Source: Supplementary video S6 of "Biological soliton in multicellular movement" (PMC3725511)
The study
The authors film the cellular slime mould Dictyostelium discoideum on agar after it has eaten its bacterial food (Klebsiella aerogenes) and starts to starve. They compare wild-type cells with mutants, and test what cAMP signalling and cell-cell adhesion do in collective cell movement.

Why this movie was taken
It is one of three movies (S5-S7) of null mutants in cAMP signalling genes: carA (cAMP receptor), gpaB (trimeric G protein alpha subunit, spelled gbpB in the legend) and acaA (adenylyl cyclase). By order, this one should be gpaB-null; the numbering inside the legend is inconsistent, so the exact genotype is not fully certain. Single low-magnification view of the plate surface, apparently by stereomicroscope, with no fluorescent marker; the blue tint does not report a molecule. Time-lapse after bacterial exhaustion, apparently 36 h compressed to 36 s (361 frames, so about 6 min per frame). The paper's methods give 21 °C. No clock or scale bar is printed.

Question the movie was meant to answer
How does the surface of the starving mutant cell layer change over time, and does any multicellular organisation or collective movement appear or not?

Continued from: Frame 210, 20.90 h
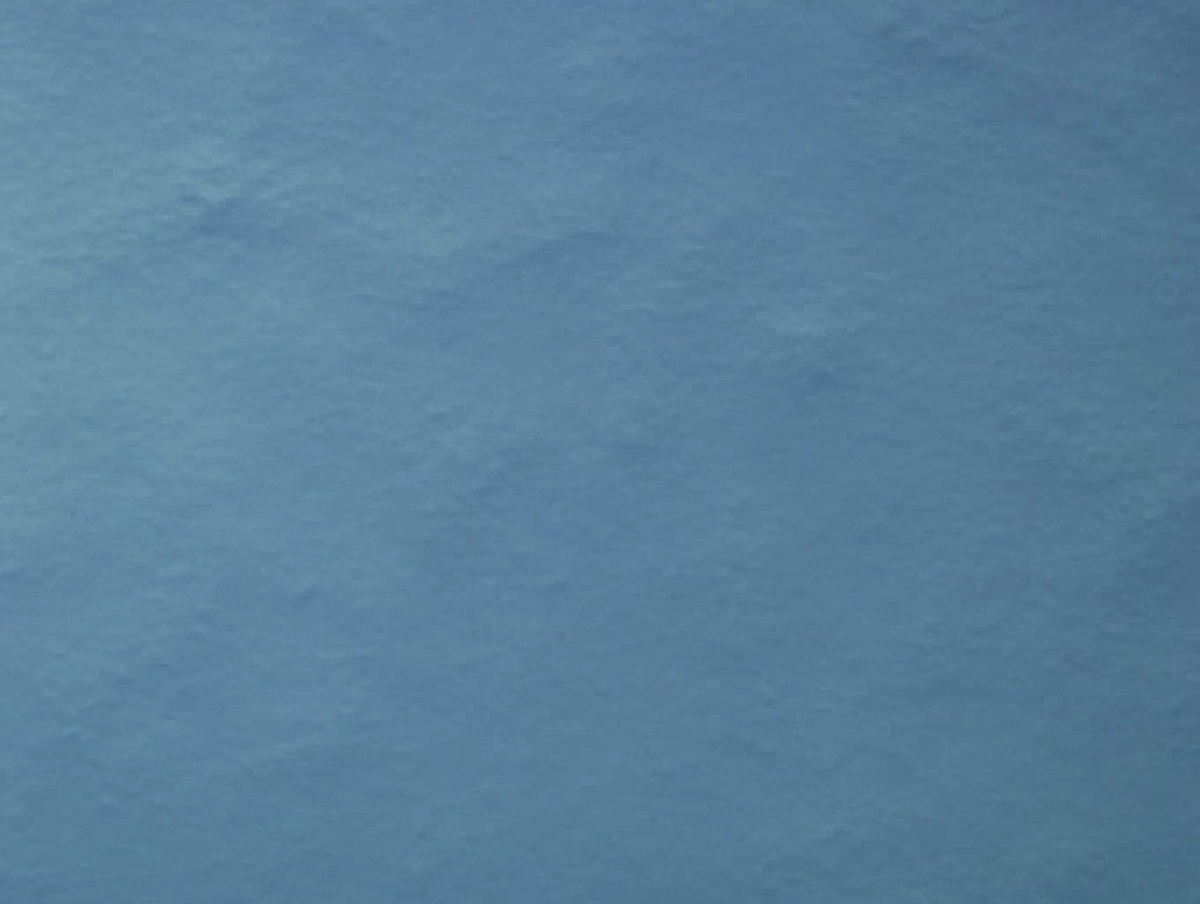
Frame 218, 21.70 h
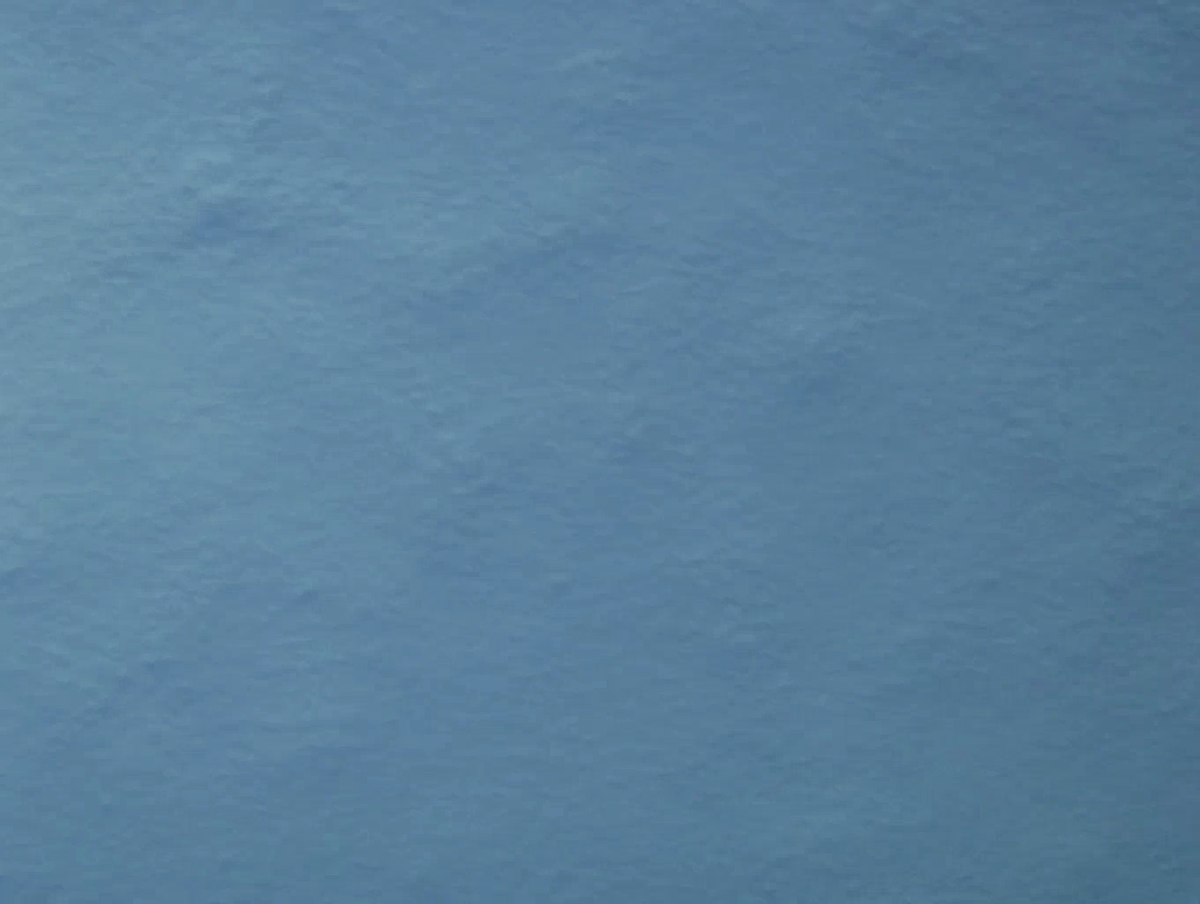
The starving cells still form an unorganised carpet, with no visible gathering over these 48 minutes. The main hollows keep their positions. The small group of bumps beside the uppermost hollow holds its place, but neither it nor any other bump grows into a mound or draws in its neighbours. The finer relief sharpens everywhere at about 21.6 h, on the same 1.2 h schedule as before, so this is again a video refresh.

A lost steering signal, rather than a broken crawling machine, would probably explain this. In other work, gpaB-null cells still chemotax to folate, a bacterial cue sensed through a different G protein, Gα4. With the bacteria eaten, that cue should be largely gone, leaving nothing to align the cells. The flat layer cannot confirm the genotype, however: losing cAR1 or adenylyl cyclase would also stop the relay, and the paper's two sister mutant layers are just as flat.

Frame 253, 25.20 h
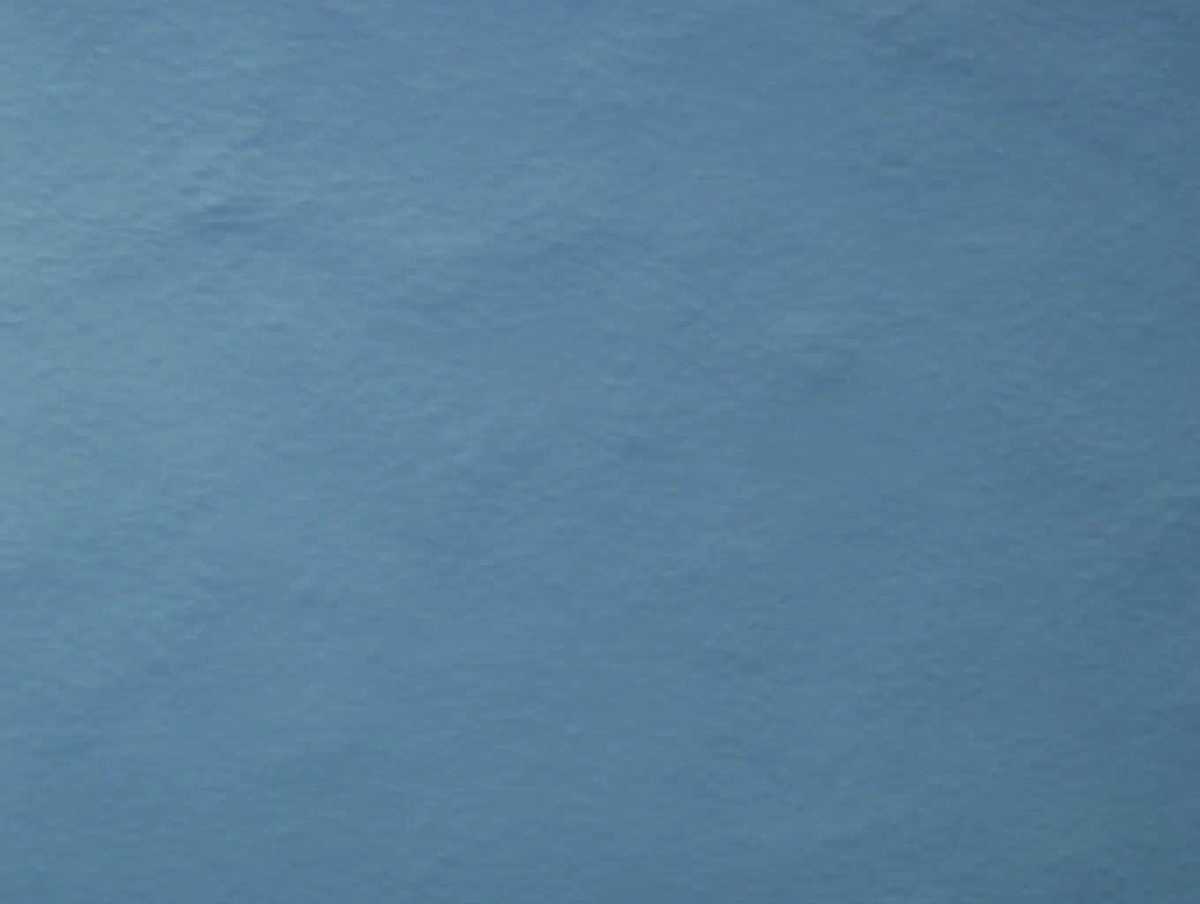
The starving cells remain a flat, ungathered carpet at just over 25 h, well after the paper's wild-type layer had finished making fruiting bodies, at about 19 h. Over these 3.5 h the hollows stay in place. The uppermost one now looks narrower and the fine relief slightly softer, perhaps from continued slow levelling, but no mound, stream or upright structure appears.

The block probably affects cell fate as well as movement. In wild-type cells, the cAMP that gathers them also helps drive PKA activity and developmental genes, and in mounds they become spore or stalk cells. In other work, acaA-null cells given extra PKA activity can still build fruiting bodies without adenylyl cyclase A. Missing waves may therefore not be the whole reason for this flatness: the cells may also be held early in development. Surface shape alone cannot show their gene expression.

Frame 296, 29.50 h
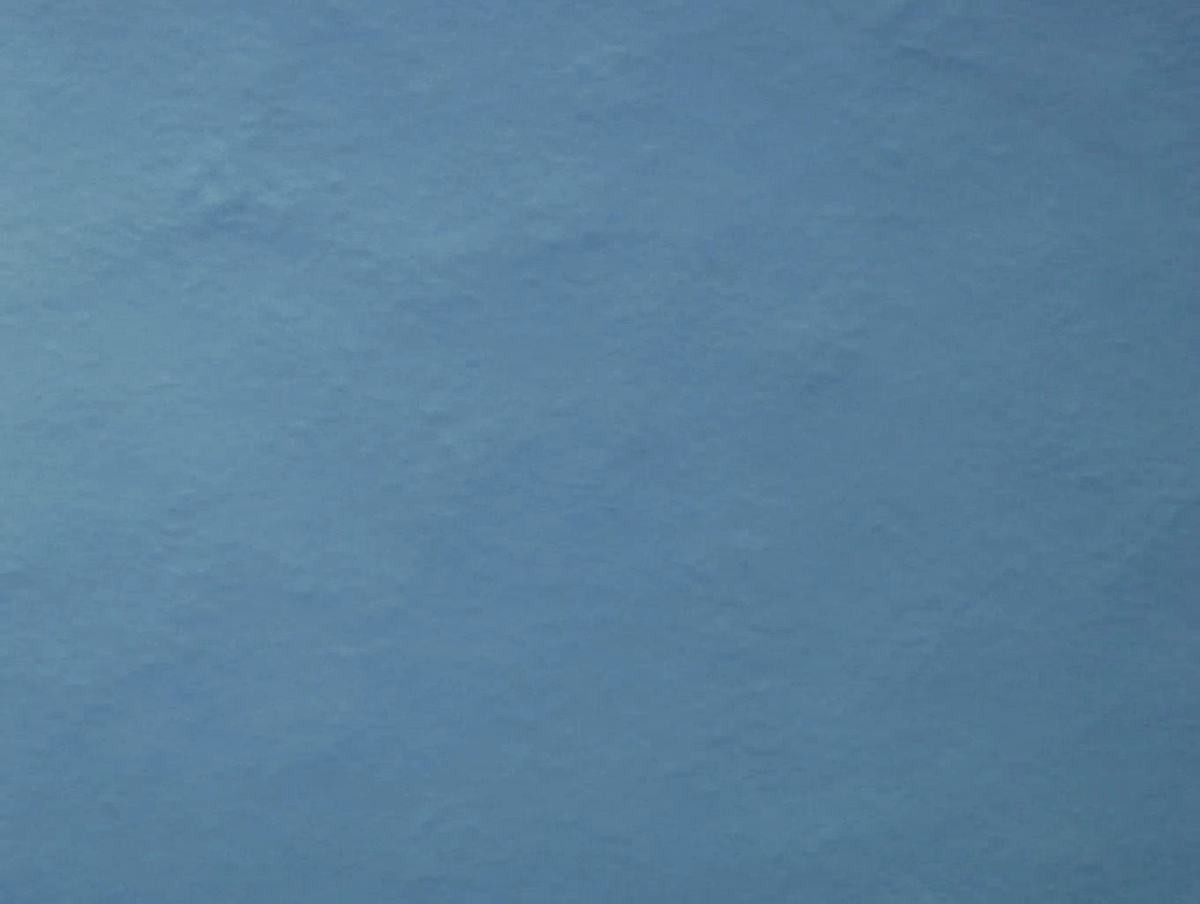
The starving cells remain a flat carpet at 29.5 h, with no mound, stream or upright structure formed in the last 4.3 h. The main hollows stay in place; the uppermost looks more broken up, and the small knot of bumps beside it persists. The relief elsewhere is a little softer. Compared at the same point of the video's refresh cycle, the layer has lost a further few per cent of its fine relief, so the slow levelling continues but has nearly stopped.

The layer also shows no sign of a backup route to collective movement. In other work, some Dictyostelium mutants that cannot chemotax to cAMP still travel as dense bands, because cells touching tail to front, partly through TgrB1, follow one another (PMC7213982). The paper's own movie of such a mutant shows moving ridges; none crosses this layer. These cells may lack the necessary adhesion proteins, since blocked cAMP signalling can hold development before they accumulate. Wholesale cell death is less likely, because the finest relief is still being reworked, but survival is not measured here.

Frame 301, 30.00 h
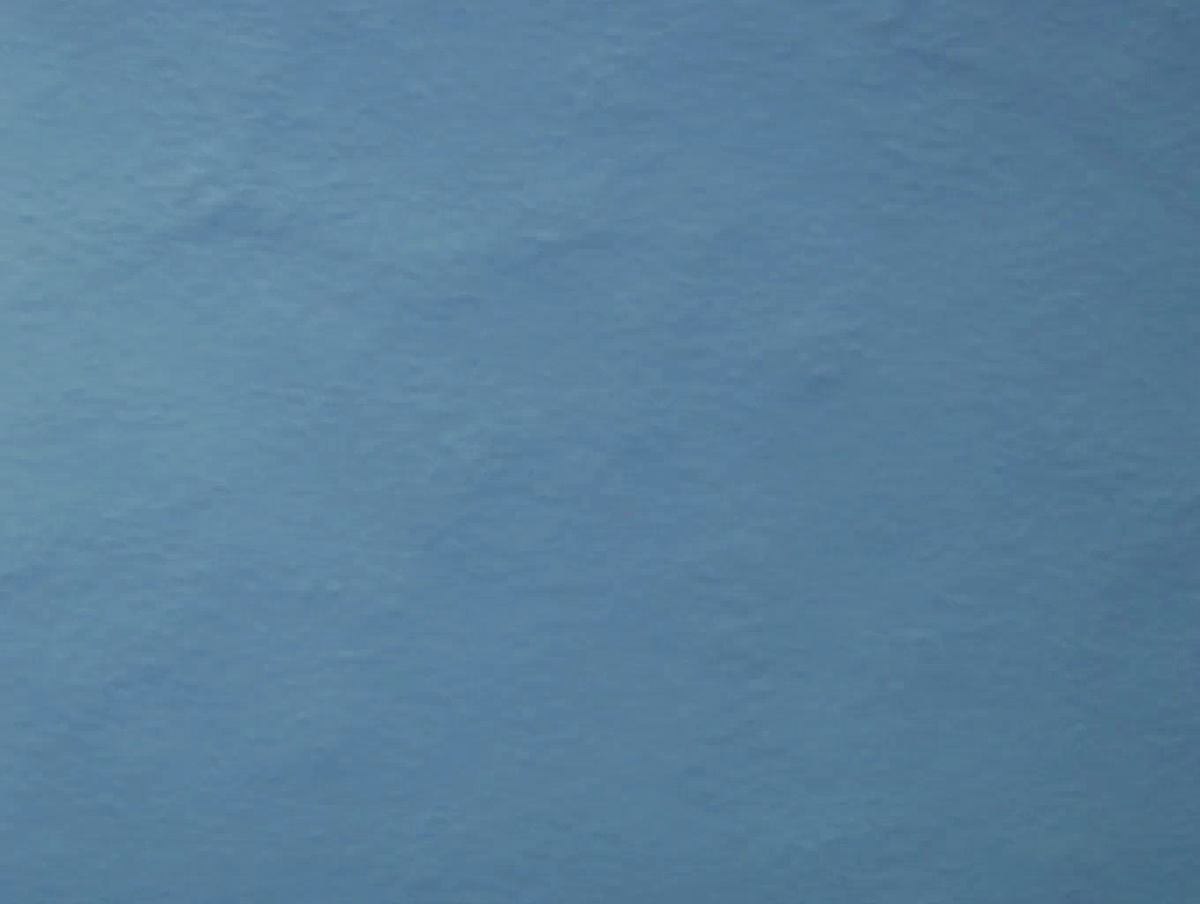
The starving cells did not visibly reorganise in this half hour: the hollows keep their places, and no mound, stream or moving ridge appears. The whole field brightens by about 2% in one frame at 29.6 h and then dims, which points to the lighting, and the fine relief is refreshed again at 30.0 h when the video refresh is due. Neither is evidence of a burst of crawling.

This continued flatness fits cells that cannot amplify small differences in packing, but it does not show which link of the cAMP pathway is missing. In other work, adenylyl cyclase-null cells given cAMP pulses from outside can still switch on aggregation genes and chemotax, because their receptor and Gα2 remain intact, whereas Gα2-null cells cannot be rescued this way. With no such test here, both kinds of cell would probably make the same flat carpet, as the paper's sister mutants do. The finest relief goes on changing between these jumps, which favours cells crawling at random over cells that have all stopped or died, though no single cell is resolved.

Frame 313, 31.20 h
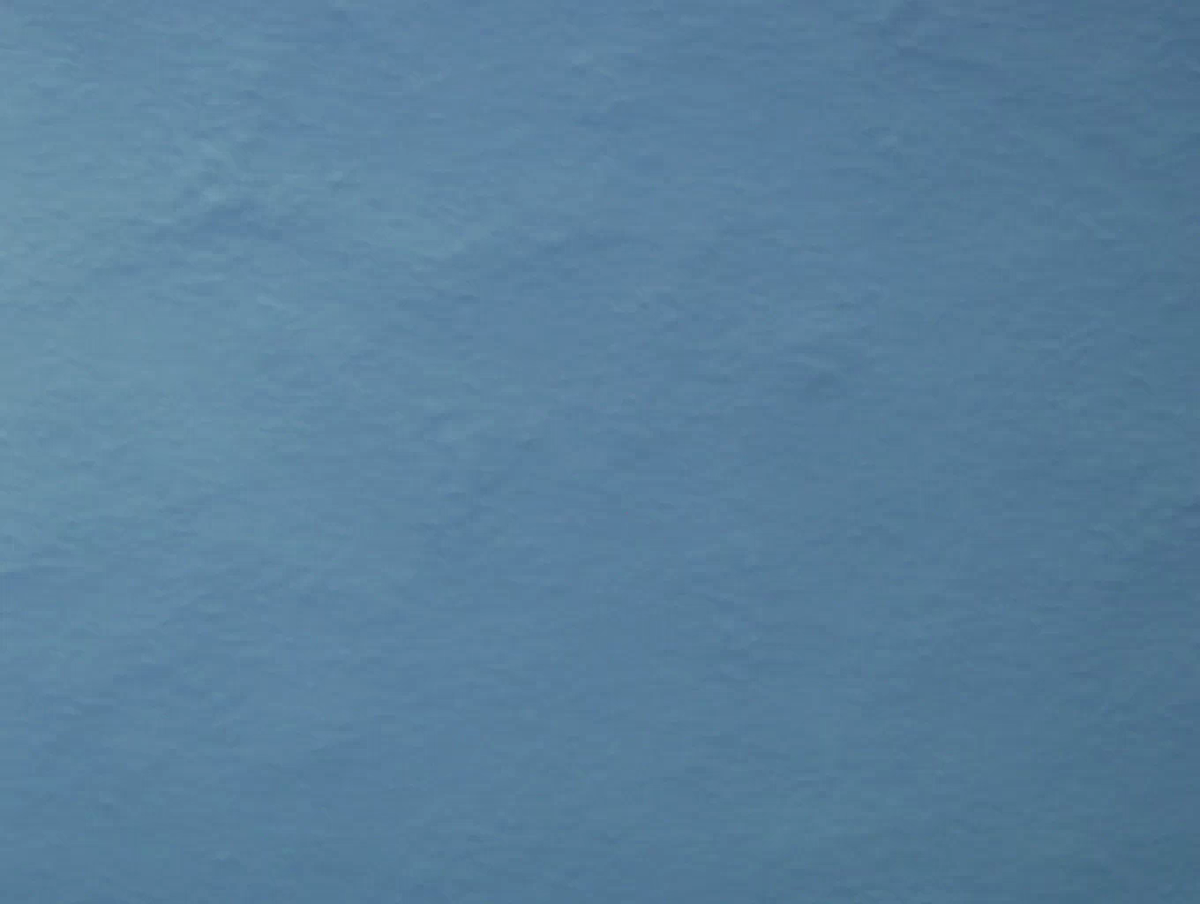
The starving cells did not visibly reorganise over these 72 minutes: the main hollows keep their places, and no mound, stream or moving ridge forms. The small hollow right of the centre stays put until 31.0 h and looks softer at 31.2 h. That change comes with the next whole-field video refresh, so I would not read it as cells filling the hollow.

More than a day without even a late centre suggests that no partial substitute restores gathering. In other work, cells lacking cAR1 can still respond to strong cAMP stimulation through a second, weaker receptor, cAR3, whereas Gα2 acts downstream of both receptors in chemotaxis and relay. Losing Gα2 should therefore close that bypass too. This fits the likely genotype without proving it, since cAR3 would probably help little without added cAMP. Clumps of a few cells could also form below what this magnification resolves.

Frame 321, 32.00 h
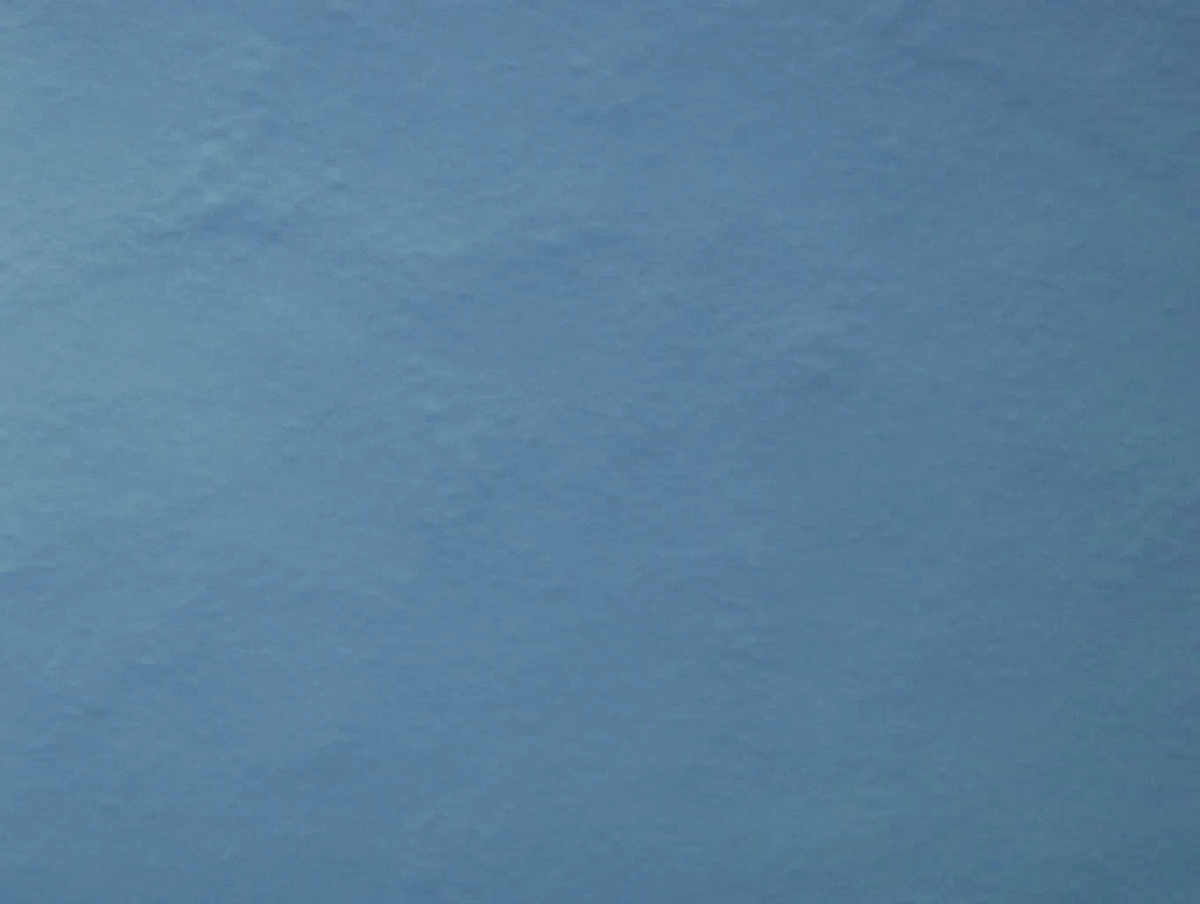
The starving cells did not visibly reorganise over these 48 minutes. The main hollows keep their outlines, the fine relief is reworked only locally, and no mound, stream or moving ridge forms. The small hollow right of the centre is still there at 32.0 h, which supports reading its softening at 31.2 h as a video effect rather than cells filling it.

Too few neighbours is an unlikely reason for this failure. In other work, starving Dictyostelium secrete conditioned medium factor (CMF), which accumulates only when many cells starve together and is essential for signalling through cAR1 (PMC5055082). In a carpet this continuous, CMF should be plentiful if the cells still secrete it. The block therefore probably lies after density sensing, in how cells receive or relay cAMP, which fits the loss of Gα2. CMF is not measured here, however. The fine relief still changes more than settled agar does, so the layer is probably not wholly dead, though exhausted cells could make it unresponsive.

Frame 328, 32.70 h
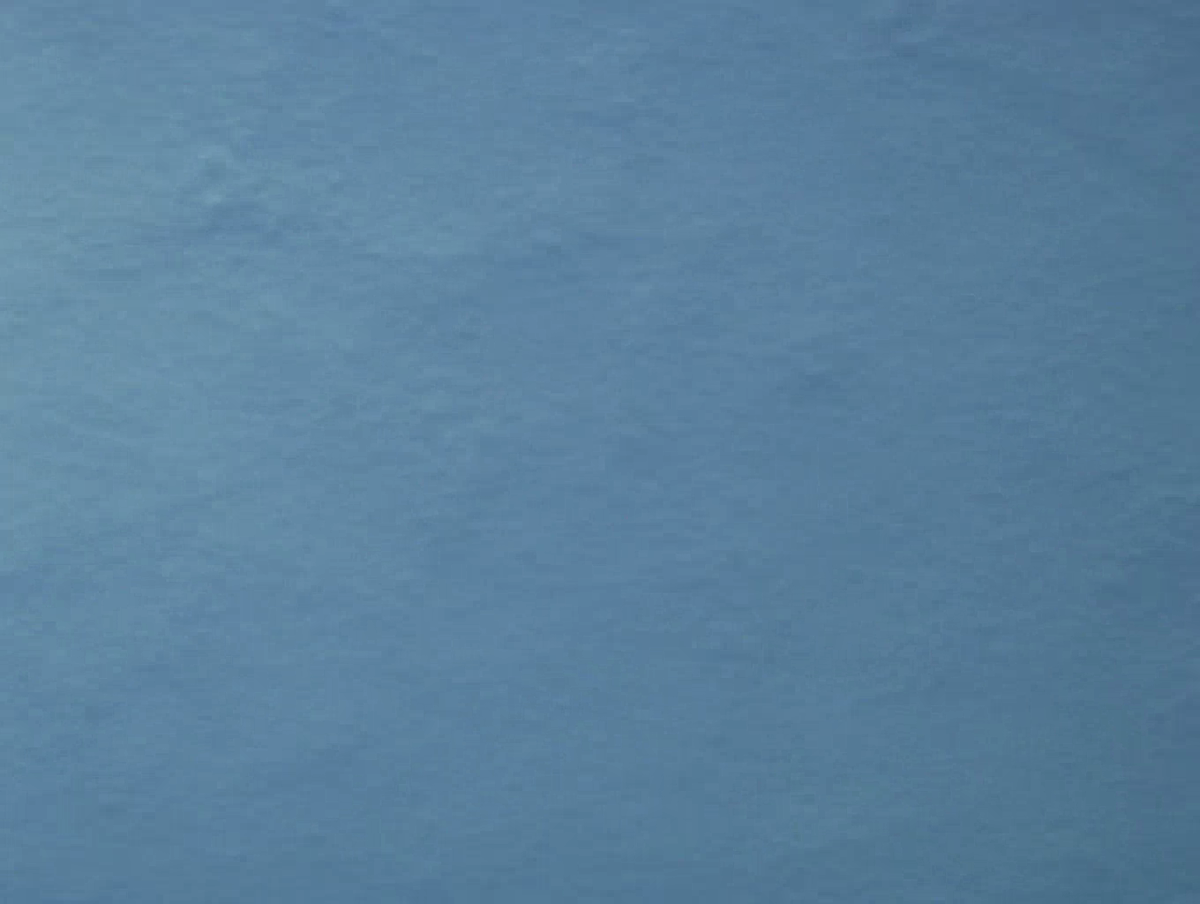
The starving cells still do not gather over these 42 minutes. A knot of small bumps beside the uppermost hollow keeps its place but neither grows nor draws in neighbours. The hollow itself looks paler by 32.7 h, but the fine relief resets across the field at about 32.4 h, when the video refresh is due, and the whole field brightens by about 5% for one frame at 32.5 h, so I would not read this as cells filling it.

The layer around the knot is also informative. When wild-type cells aggregate, each centre draws cells from a wide territory and leaves thinned or bare agar between streams and mounds, as the paper's wild-type movie shows. Here the carpet stays continuous, with no cleared zone. The knot has stood in this place since about 20 h, so it is not simply relief left from the start; it is probably a small local clump or uneven packing rather than a weak aggregation centre. This fits cells that cannot recruit one another through cAMP, although clumps of a few cells could form without visibly depleting the layer.

